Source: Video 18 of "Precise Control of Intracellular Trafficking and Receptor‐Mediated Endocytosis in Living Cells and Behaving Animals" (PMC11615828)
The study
The authors build a tool meant to tether chosen vesicles to the cytoskeleton on demand. One dimerizing domain (FKBP) is put on a vesicle marker and its partner (FRB) on a microtubule-binding protein; rapamycin makes the two domains bind each other. They test the tool on many vesicle types in living cells.

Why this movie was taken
It is part of the tests of specificity. A COS7 cell expresses EMTB-CFP-FRB (on microtubules, not shown), LAMP1-mNeon-FKBP (green, lysosomes, carries the dimerizing domain) and RFP-Rab7a (red, late endosomes and lysosomes, no dimerizing domain). Rapamycin (100 nM) is added; the time of addition is not given in the material available. Top row: green channel; bottom row: red channel. Left, whole cell with a boxed region; middle, the box enlarged; right, computed vesicle tracks in that region (figures in the paper colour such tracks by mean speed). The printed clock runs from 0 to 180 s, about 2.5 s per frame. Scale bars 10 µm (left) and 5 µm (middle).

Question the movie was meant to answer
How do vesicles with the FKBP-tagged marker, and those with the untagged marker, move over time when rapamycin is added?

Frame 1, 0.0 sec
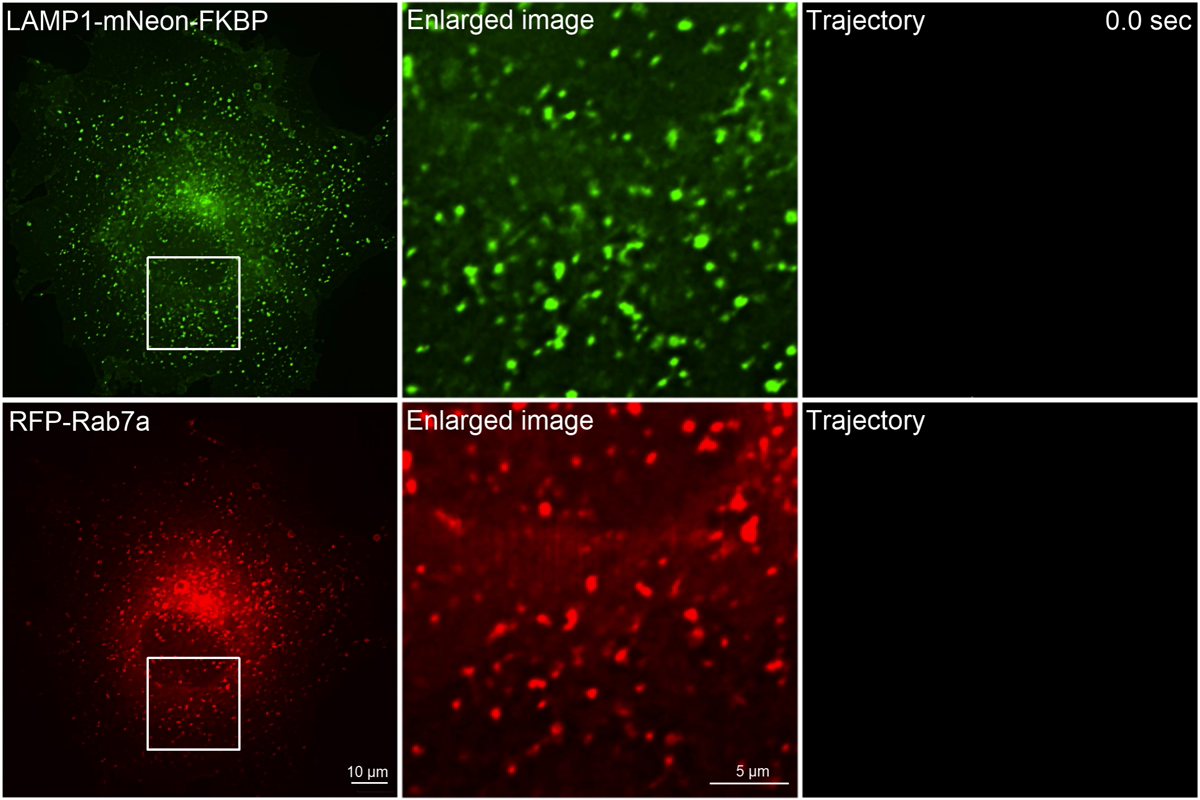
Lysosomes and late endosomes in this COS7 cell normally travel in both directions along microtubules, with dynein pulling them toward the cell centre and kinesins pushing them outward. Rab7a on their cytosolic face helps recruit adaptors for both motors. Their movement is typically stop-and-go, mixing directed runs with pauses and local jiggling.

The experiment adds a brake. Rapamycin should join FKBP on LAMP1 to FRB on microtubule-bound EMTB, fastening LAMP1 membranes to the track at many points, probably strongly enough to resist the motors. Rab7a has no FKBP, so it tests specificity, but imperfectly: Rab7a membranes that also carry tagged LAMP1 could be tethered too.

At clock zero, LAMP1 vesicles are spread from a dense juxtanuclear cluster out toward the periphery, while the Rab7a signal is more concentrated near the centre, as expected where dynein gathers late endosomes around the microtubule-organizing centre. The enlarged region runs from over the edge of the nucleus, on its side away from that cluster, into the cytoplasm beyond. There the two markers already overlap widely: about four-fifths of the brightest Rab7a puncta sit on a LAMP1 punctum, against roughly 15% by chance, once a small constant offset between the panels is allowed for. About a third of the brightest LAMP1 bodies, mostly farther out, have little Rab7a, which argues against bleed-through. In another cell line most endo-lysosomes likewise carried both proteins [PMC3200357]. The track panels are still empty, so this frame reveals neither motility nor whether tethering has begun.

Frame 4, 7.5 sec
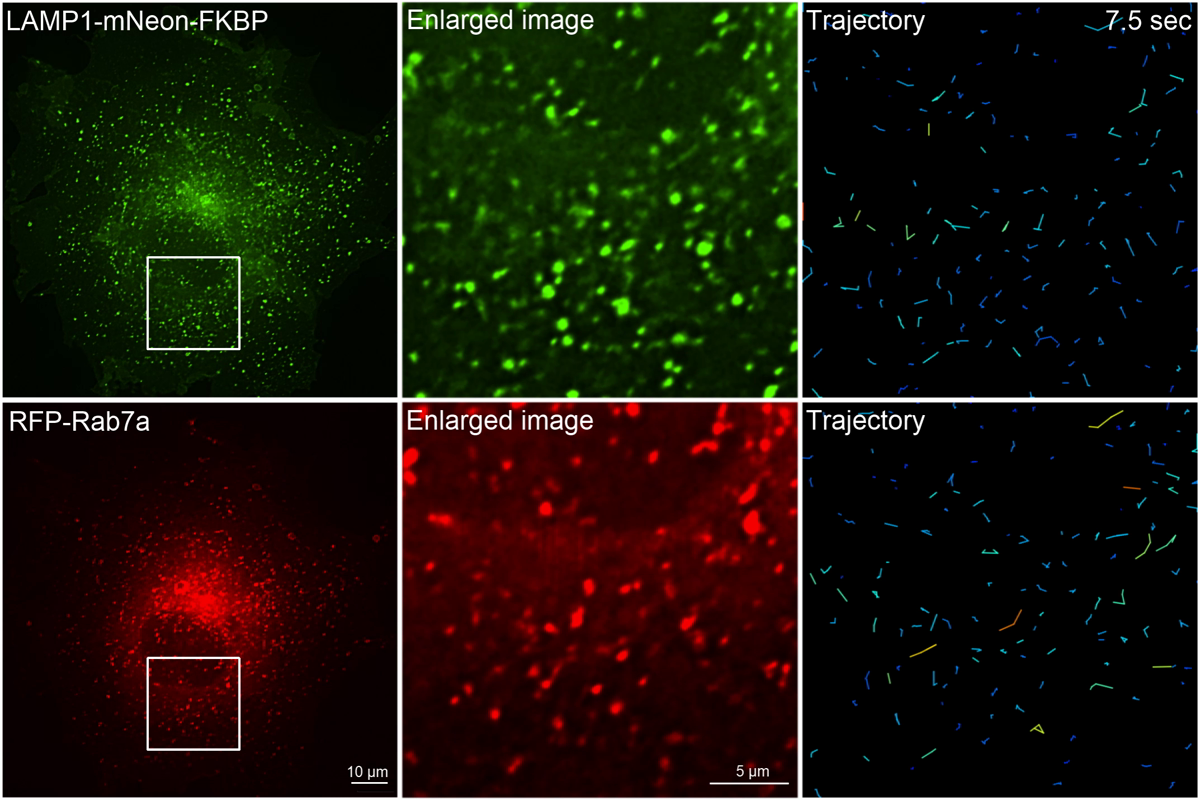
Over these first seconds, both vesicle populations are moving, but most only jiggle or creep while a minority make directed runs. Most tracks in either channel are under about 1 µm long. A few Rab7a vesicles cover roughly 2 µm, a few tenths of a micrometre per second or more, which fits motor-driven transport along microtubules. Some LAMP1 vesicles also make longer displacements, so the tagged population is not uniformly held. Several tracks bend or double back, as expected when opposing motors alternate, although linking errors in crowded areas could give the same shape.

Larger LAMP1 and Rab7a bodies mostly keep their positions, while smaller puncta rearrange around them. Size-related drag, pausing or docking could explain this without rapamycin.

The Rab7a set has more fast tracks, but this is not yet evidence of selective tethering: there is no before-and-after comparison, and the speed colours may average over later motion.

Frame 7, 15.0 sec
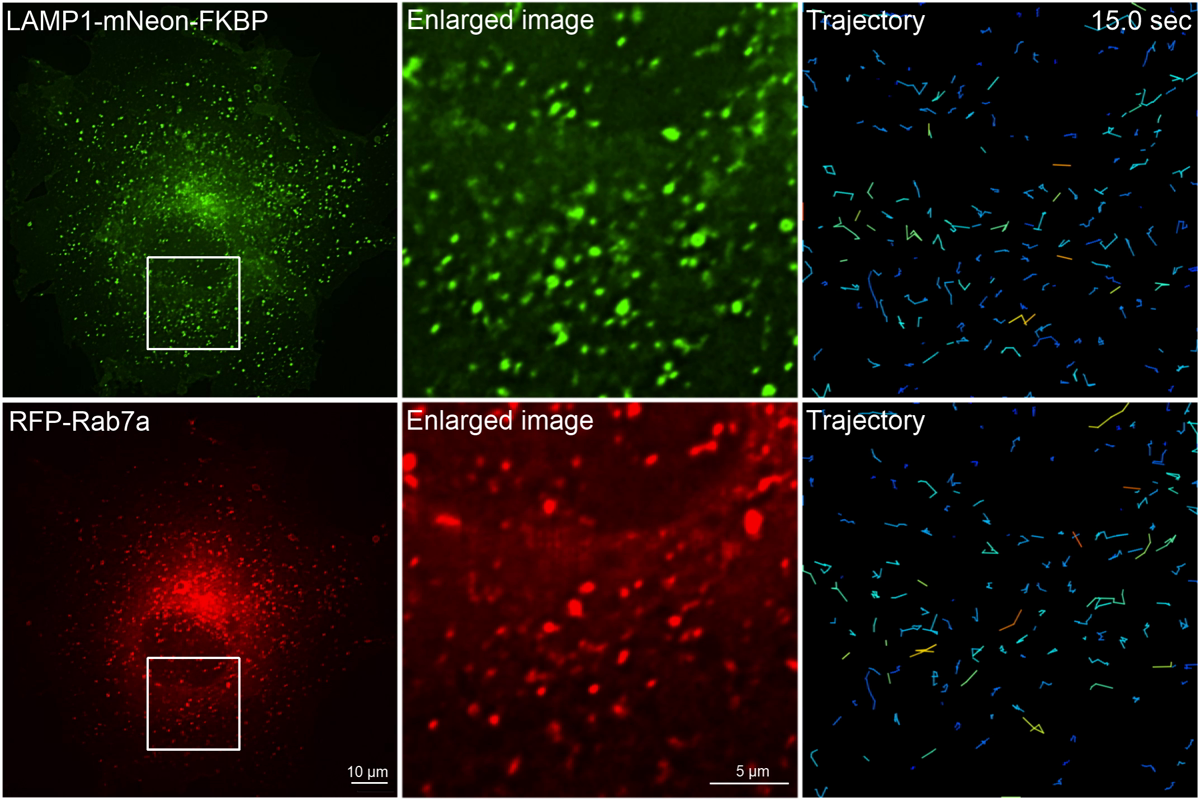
The tagged lysosomes are still free to be hauled by motors, so general tethering of the LAMP1 population is not evident by 15 s. Several new fast LAMP1 tracks appear, including straight steps of around 1 µm and a zigzag run, while the Rab7a set also gains fast tracks. This narrows the early Rab7a excess I noted at 7.5 s, which may have been sampling of a few brief runs.

Most vesicles in both populations remain in short, bent tracks, and a fast Rab7a track now crosses back over itself. Switching between dynein and kinesin could explain this, but so could linking errors.

The largest LAMP1 and Rab7a bodies barely shift while small puncta move among them. Two neighbouring LAMP1 bodies remain closely apposed, perhaps docked, but this is not evidence of fusion. Longer tracks mainly reflect elapsed time. Either rapamycin is not yet acting, or crosslinks are still too few to hold most vesicles; the frames cannot distinguish these.

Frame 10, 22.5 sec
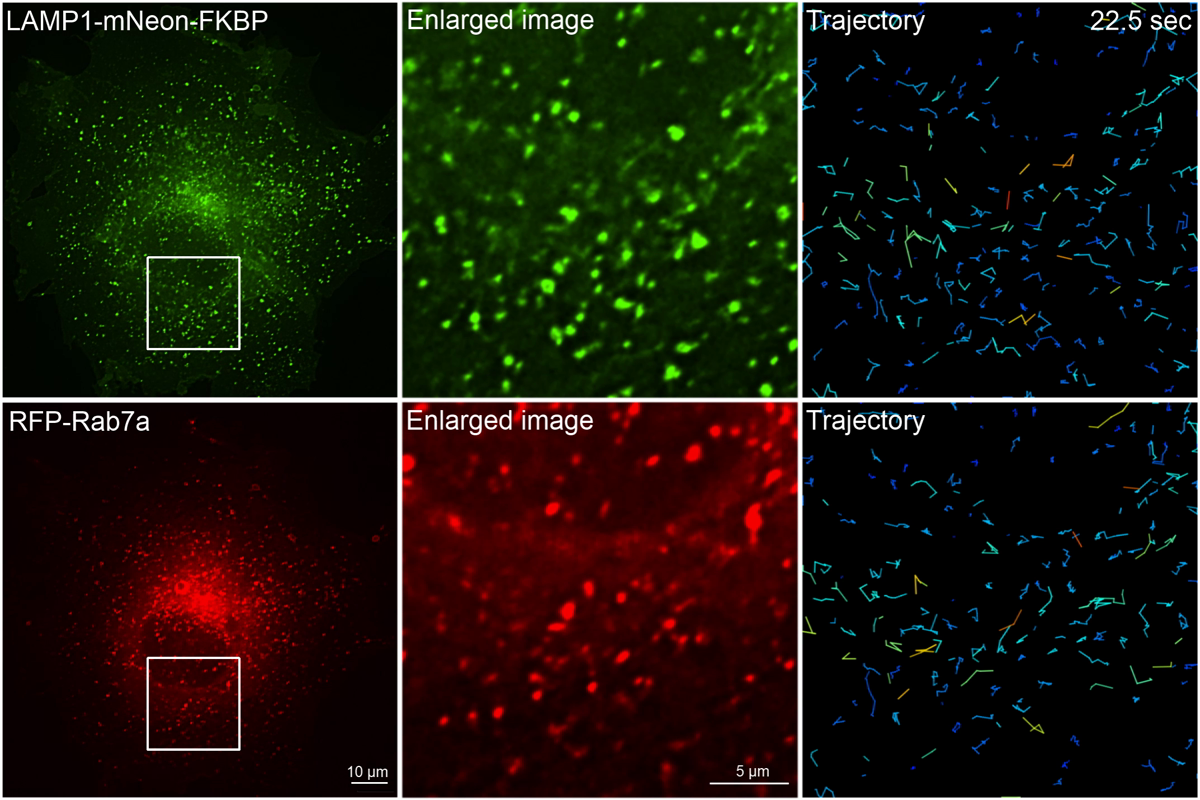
Motors still move at least part of the tagged population: LAMP1 vesicles keep starting fast runs, including a new straight step of roughly 1 µm between consecutive exposures, near 0.5 µm/s and plausible for dynein or kinesin. Another fast LAMP1 track has lengthened and turned. Rab7a vesicles also add fast tracks, so the two populations still show no clear divergence in motility. Most vesicles in both remain in short, bent paths, and finished tracks fade only slowly from the display, so growing coverage does not mean faster transport.

Contacts between organelles are also changing. The smaller of the two apposed LAMP1 bodies now sits slightly apart, while the larger has become angular, probably because another vesicle touches or overlaps it. The possible docking I noted at 15 s was therefore not stable. A large Rab7a body now has a small protrusion, which could be a tubule or an adjoining vesicle. Extensive tethering remains undetected, though a tethered minority could hide among the slow tracks.

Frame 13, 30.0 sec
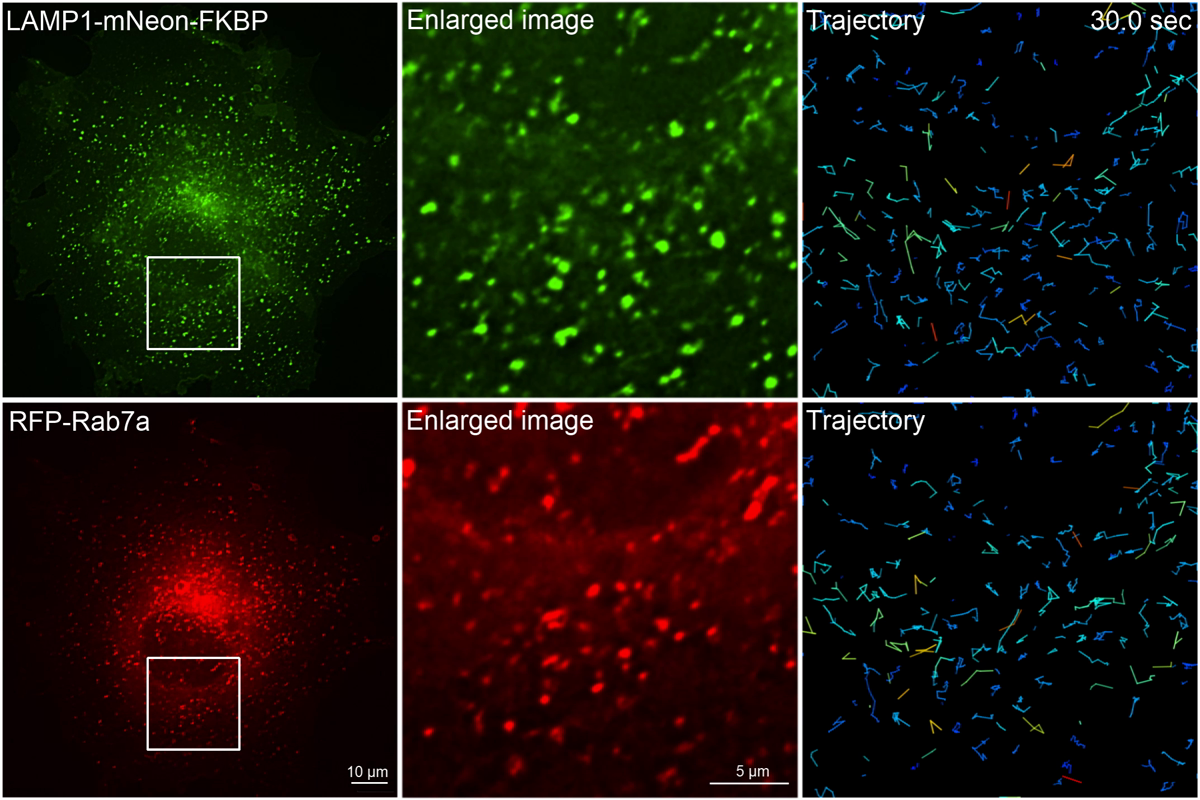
Tagged lysosomes are still being pulled apart from one another and carried away, so tethering is not holding this population as a whole. The angular LAMP1 body I noted at 22.5 s resolves into a large and a smaller vesicle joined like a dumbbell. By 30 s they sit about 3 µm apart, the smaller apparently covering over 1 µm in the last 2.5 s, a motor-like speed. This fits a contact pulled apart by motors; fission is also possible. Another LAMP1 pair comes together, without evidence of fusion.

Two large Rab7a bodies, one over the edge of the nucleus and one at its rim, change from compact to elongated, beaded forms with roughly parallel axes. The one over the nucleus has a fainter LAMP1 counterpart that lengthens along the same line, so it carries the FKBP-tagged marker too. Motors probably stretch tubules from these bodies along microtubules, or vesicles line up on one track; the images cannot separate these. Large bodies are therefore less static than I described earlier.

Each marker gains a fast track, while most vesicles still jiggle locally, so their motility has not clearly diverged.

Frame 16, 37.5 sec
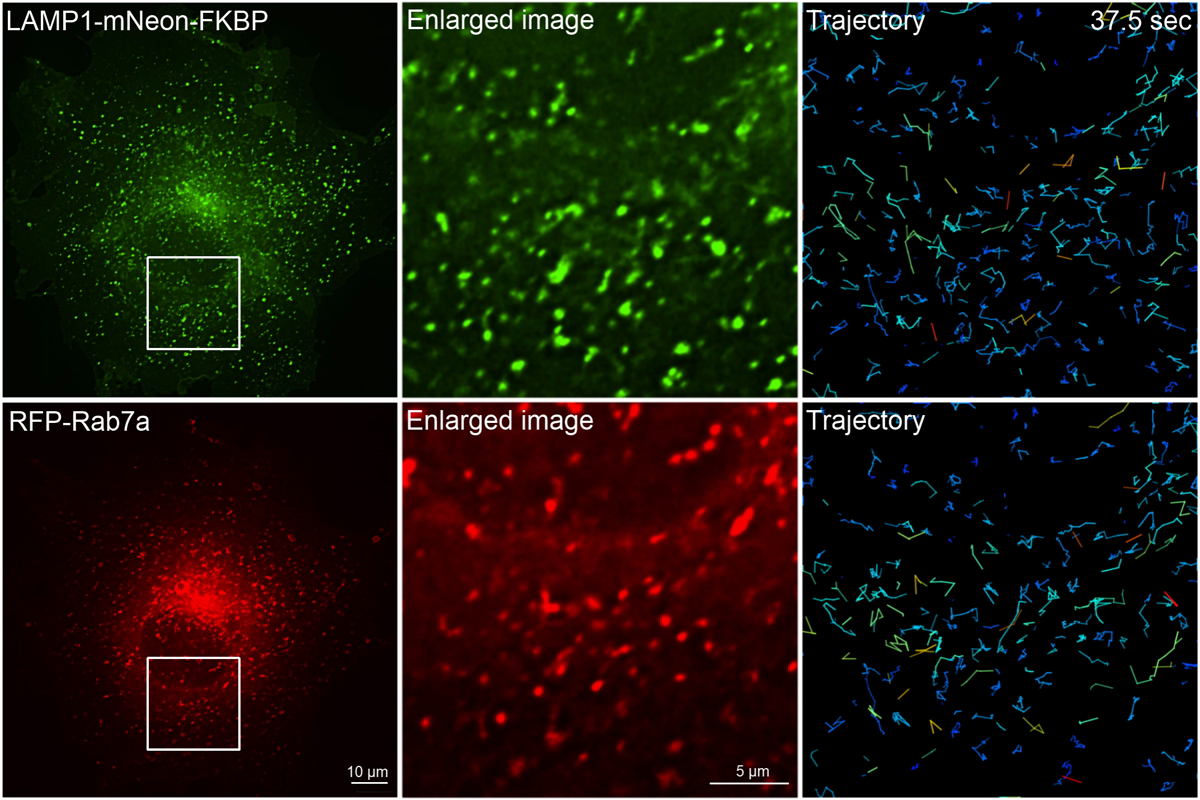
Motors still move and reshape membranes in both populations, so 37.5 s brings no sign of general braking. LAMP1 and Rab7a each gain at least one new fast track while most vesicles keep jiggling locally, and the tagged lysosomes show no selective slowing.

The elongated Rab7a body over the edge of the nucleus separates into a row of distinct puncta, and LAMP1 beads lie along the same row, so these are organelles carrying both markers. In the other, at the nuclear rim, one end moves away and leaves a compact spindle. This favours vesicles lined up on a shared track over the single stretched tubules I suggested at 30 s, although a tubule pinching apart remains possible. A nearby Rab7a vesicle grows a thin tail that persists over the last exposures, probably a tubule drawn out by a motor or a small vesicle passing alongside.

LAMP1 contacts also turn over: the pair that had come together by 30 s separates again, while two larger neighbours merge into one elongated outline. That could be docking or overlap; fusion is not shown.

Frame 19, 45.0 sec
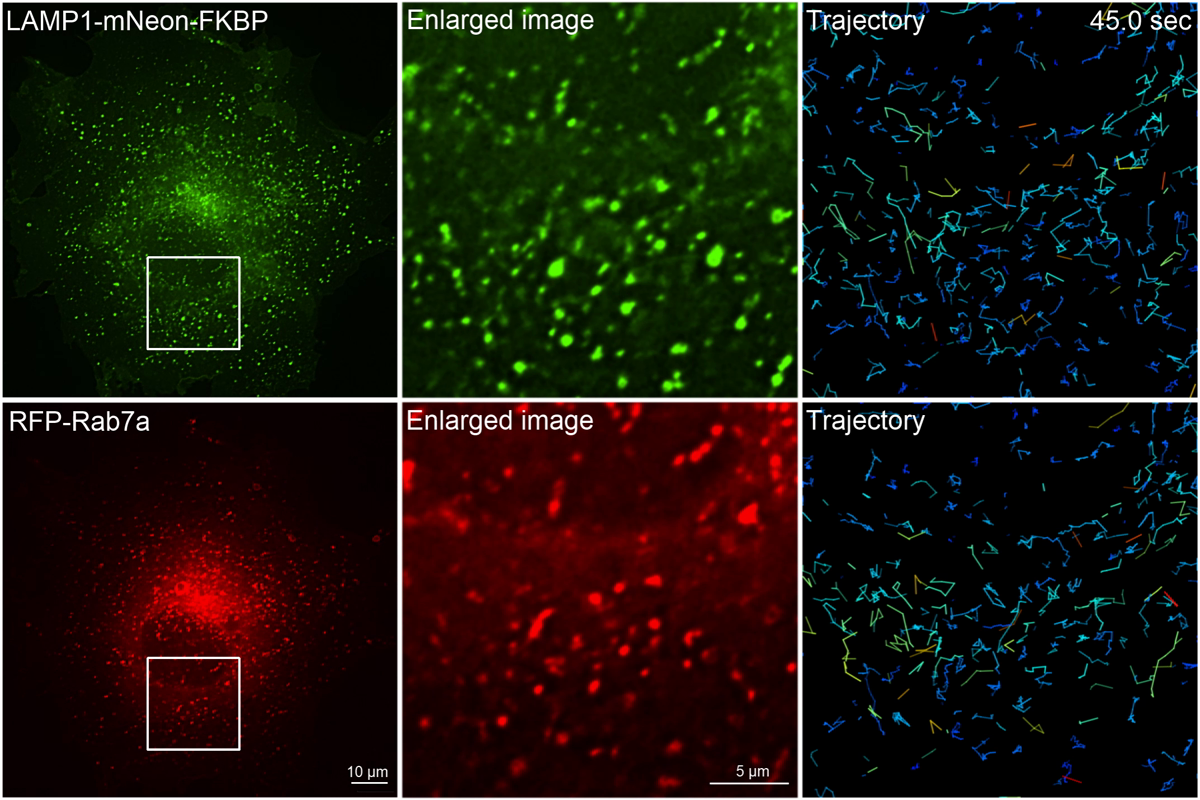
Motors, or something else able to pull on membranes, are still deforming both populations faster than any tethers hold them. The elongated LAMP1 body formed by 37.5 s becomes more compact, shows a thin tail of roughly 1 µm at 42.5 s, and is a smooth teardrop by 45 s. A tubule pulled out and then relaxing under membrane tension would fit, as would a small vesicle leaving. Fusion of the earlier pair is possible but unproven.

Below the perinuclear zone, an L-shaped Rab7a cluster straightens into a rod over 2 µm long, then shortens and thickens slightly. A LAMP1 streak of similar orientation lies near the matching position at 42.5 s, so this membrane may carry both markers, the kind of overlap that could make Rab7a an imperfect control. The compact Rab7a spindle becomes triangular, probably through pulling or a touching neighbour.

Each marker gains a few faster tracks while most vesicles jiggle, so selective braking of LAMP1 remains undetected.

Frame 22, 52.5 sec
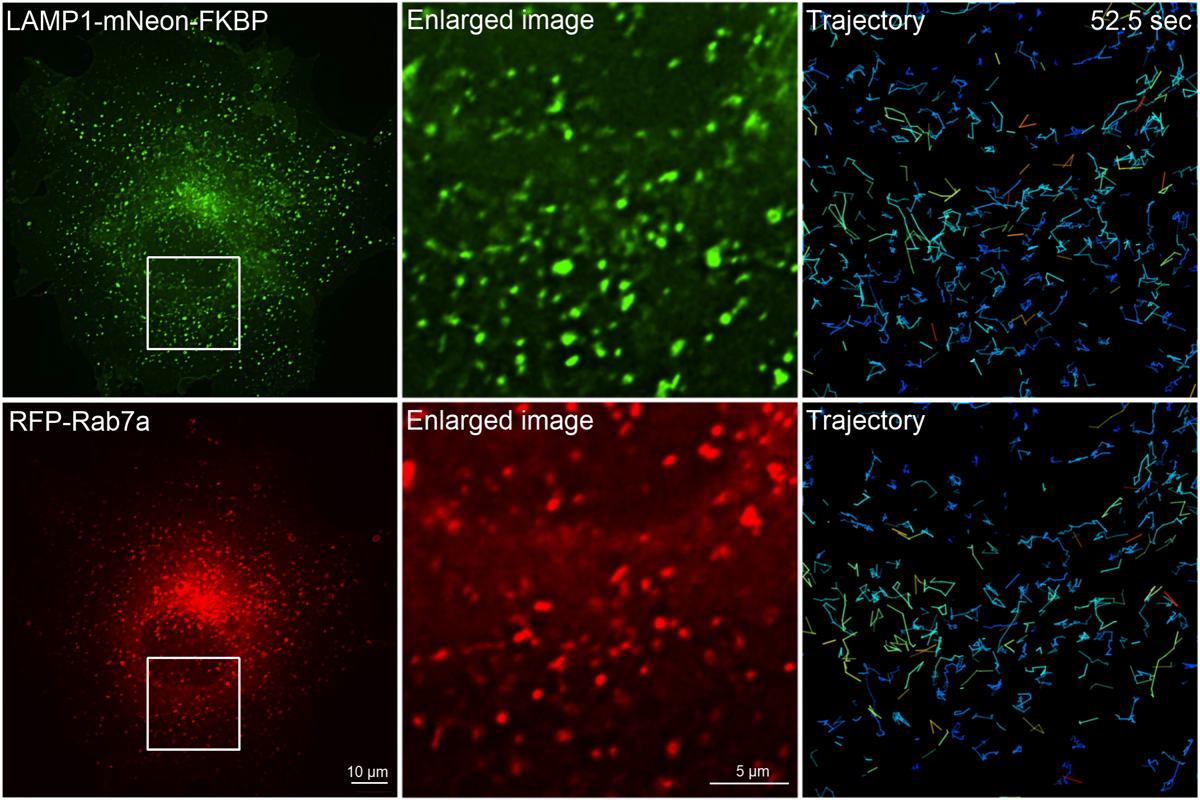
Membranes that had looked joined keep separating, so motors, or other pulling forces, still rearrange both populations without visible general restraint. The Rab7a rod outside the perinuclear zone breaks up by 47.5 s, and two short bodies then lie about 2 µm apart; vesicles sharing a track now seem as likely as one stretched membrane, though fission would look the same. The beaded Rab7a group over the edge of the nucleus also opens up, one bead's gap to the rest roughly doubling to about 2.5 µm. The tailed Rab7a vesicle becomes a compact oval, as if its tubule had recoiled or a neighbour had left.

The LAMP1 teardrop rounds by 50 s, then widens sideways, but hardly changes position. The large triangular Rab7a body at the nuclear rim, which also holds some LAMP1, stays in place too. With vesicles still running elsewhere, staying put cannot be read as tethering. New fast tracks are few in either channel and most vesicles only jiggle, so LAMP1-selective braking remains undetected.

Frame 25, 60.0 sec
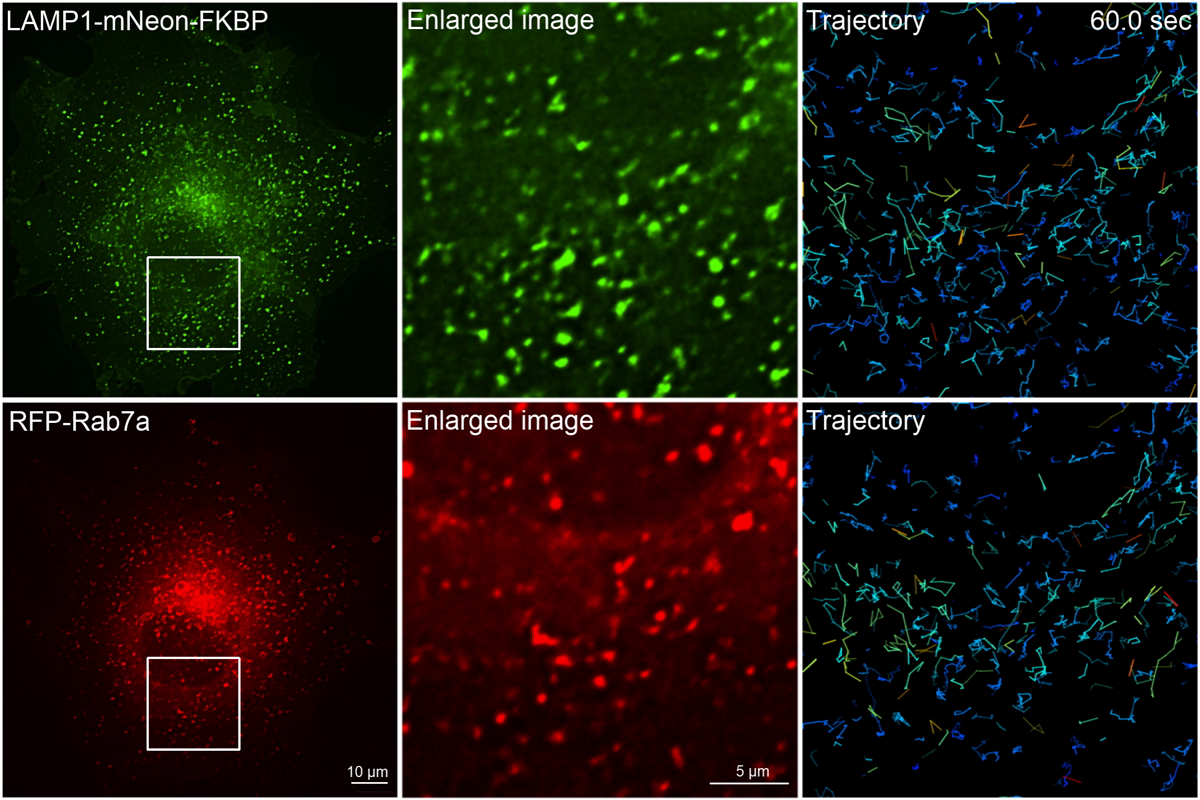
Pulling forces, probably from motors, continue to reassemble and move membranes in both populations, so a minute in there is still no general LAMP1 brake. Below the perinuclear zone, Rab7a bodies that had separated by 52.5 s gather again, forming a compact rod by 57.5 s and an L-shaped body at 60 s. This return to an earlier shape favours vesicles meeting and parting along crossing tracks over one membrane that divided, though fusion is possible. Nearer the nucleus, a Rab7a rod acquires a short beaded chain beneath it.

A fairly large, rounded LAMP1 body shifts almost 1 µm between the last two exposures, roughly 0.3–0.4 µm/s, so at least this tagged lysosome is not firmly held. Another LAMP1 body joins a small neighbour through a thin bridge about 2 µm long at 60 s, perhaps a tubule or passing vesicle.

The largest LAMP1 and Rab7a bodies deform almost in place. Each marker adds only a few fast tracks, so their motility has not clearly diverged.

